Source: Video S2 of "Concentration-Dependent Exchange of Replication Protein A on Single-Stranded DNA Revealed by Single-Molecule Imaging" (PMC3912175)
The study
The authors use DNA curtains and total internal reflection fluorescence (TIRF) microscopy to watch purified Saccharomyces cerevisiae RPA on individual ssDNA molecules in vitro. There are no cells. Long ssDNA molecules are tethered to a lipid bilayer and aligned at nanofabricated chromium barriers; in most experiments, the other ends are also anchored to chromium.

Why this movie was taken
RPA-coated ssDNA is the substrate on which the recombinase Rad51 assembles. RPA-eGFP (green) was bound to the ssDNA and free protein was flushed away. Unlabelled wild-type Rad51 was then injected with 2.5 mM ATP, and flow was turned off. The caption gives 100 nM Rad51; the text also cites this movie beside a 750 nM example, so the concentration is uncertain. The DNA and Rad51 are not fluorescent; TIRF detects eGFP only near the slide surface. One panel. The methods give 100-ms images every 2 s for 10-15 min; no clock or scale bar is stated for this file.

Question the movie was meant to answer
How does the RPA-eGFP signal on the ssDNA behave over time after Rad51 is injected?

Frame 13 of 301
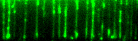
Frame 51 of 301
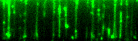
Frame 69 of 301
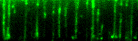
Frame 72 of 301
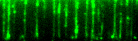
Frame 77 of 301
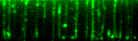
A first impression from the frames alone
RPA-rich loci reappear at the same positions on a strand for minutes. In the close-ups, the second strand has a compact brighter locus a little above its anchor cluster that recurs at almost the same height in frames 13, 18, 26, 35, 61, 86, 103, 115, 129, 198, 223 and 258, though the rest of the coat fades and flickers between them. Its left neighbour has another recurrent locus near mid-strand (frames 9, 26, 43, 51, 69, 155, 189). The bright patch there at frame 189 is really two spots, the upper at this old position. So the RPA pattern is not random flicker: some sites keep an identity. They may be persistent secondary structures or RPA clusters that Rad51 clears slowly, or points where the strand sticks to the surface. The notes treat durable clusters only near the barrier, at anchors and on the loose segment.

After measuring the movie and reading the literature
Fixed bright bands also occur without Rad51
Protein-coated DNA strands carry bright bands at fixed places for minutes, but the paper's own figures show similar bands without Rad51, so they look like a standing property of the coated DNA and not a trace of Rad51 at work.

What the available movies cannot test comes first: there is no DNA label, no wash, no bare-surface image and no exposure-matched Rad51-free movie, so the cause of the bands is untested.

The bands themselves are real. In kymographs the left strand has a steady bright row near its middle, and its neighbour one just above the anchor. The first weakens but lasts to the end; the second is firm to about frame 150 and near chance after 200, so its late sightings rest on picked frames. This is not special to two strands: of 41 interior loci on 19 strands found in frames 1-75, 39 are re-found in the next 75 frames and 33 in the next, against at most 23 and 18 after shifting rows. Other strands and empty columns do not share the pattern.

They do not need Rad51. In Video S1, whose caption names only RPA-eGFP, 90 of 90 strands keep their profiles, and the paper's minus-Rad51 kymographs are banded. All 41 loci brighten and fade with their flanks (median r 0.86), as if whole strands move in and out of the TIRF field, though lamp flicker may add to it. In Fig 5C, on one single-tethered molecule, bands ride along as the DNA shortens and lengthens. The simplest reading is that some stretches hold more DNA, and so more RPA, per pixel. The substrate is M13 rolling-circle ssDNA, which is strongly folded, but knots, slack or RPA-DNA condensates would look the same.

Two stronger claims do not hold up. First, that the pattern survives complete exchange of RPA: total profiles in Video S3 agree across colours (r 0.86-0.96 late), but newly gained colour follows the old bands, beyond every between-strand value, in only 11 of 20 cases, mostly green-to-magenta. Second, that Rad51 clears these sites slowly: 19 of 41 loci gain contrast by frames 151-225, and the trend reverses when loci are chosen late. The authors' 750 nM example clears almost evenly away from the anchor. Sticking of the second strand's locus to the slide remains possible; its jitter equals that of a fixed blob, and nearly that of its own flank.

All six figures were viewed; many kymographs show bands, and the passages read do not discuss them. Verdict: a real, ordinary feature of the assay, already displayed by the authors. A decisive test would compare unsaturated locus and flank decay with and without Rad51, at matched exposure, on M13 and low-complexity ssDNA.

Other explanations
1. Slow clearance by Rad51 at these sites (15%). For: a few gain contrast (x3,y22 1.38 to 2.20; x20,y28 2.06 to 2.88; x102,y26 1.53 to 4.13). Against: only 19 of 41 first-block loci gain contrast by frames 151-225 and 17 of 41 by the end; the median ratio goes 1.28, 1.25, 1.20, 1.08. But the sign depends on the block used for choosing loci: chosen in frames 151-225, it goes 1.23, 1.27, 1.32, 1.23 and 23 of 35 gain. So no clear net trend; saturation and zero clipping also bias it. Cannot be settled.
2. Sticking to the slide (12% for these loci). For: strand 2's locus is as quiet sideways as a fixed blob (sd 0.15 v 0.15 px), and in frames 1-50 its excess ignores the flank (r 0.04, partly saturated). Against: its flank is nearly as quiet (0.16), and in frames 51-150 it follows its flank (r 0.86). Double-tethered strands give no strong test.
3. RPA-ssDNA condensate (15%): human RPA can do this. Not separable here from folding; it would also be DNA-bound, so it is a version of the main reading as to cause.
4. Image artefact or chance flicker (<2%): rejected by cross-strand, shifted and empty-column controls.
Figures overlap because 3 is counted inside the main reading.

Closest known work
Nearest: PMC3912175 (source, opened) - the same bands in kymographs with and without Rad51, neither counted nor discussed.
PMC10313831 (opened, passages): M13 ssDNA with RPA is much more compacted than a low-complexity template, attributed to extensive secondary structure. Same substrate type; whole-molecule length and intensity, no fixed loci.
PMC13255724 (opened, passages): human RPA forms stable co-condensates on single ssDNA molecules that enrich RAD51. Similar RPA-rich spots; different protein species and ssDNA preparation.
PMC7797033 (opened, passages): curtains treated with 7 M urea to reduce secondary structure before RPA loading; no loci.
PMC10083600 (opened, passages): RAD51 foci on RPA-ssDNA; different label.
PMC4190069 (tried, not in the open collection): believed from memory to be a 2014 companion study; untested.
Left as new: only the counts of how long loci last.

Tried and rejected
Sideways jitter as a test for sticking: does not discriminate. M13 repeat spacing in S1: no secondary autocorrelation peak to 23 px, but high-pass filtering and uneven stretch limit it. Frame-to-frame memory of the detrended excess: lag-1 r -0.09 to 0.03, none. Locus/flank ratio as a clearance test: sign depends on which block is used to choose loci. S3 newly gained colour: 11 of 20, so my earlier claim that bands outlive complete protein turnover is withdrawn to 'suggested'. S3 between-strand baseline is high (median 0.33-0.53), since the few strands have similar profiles.

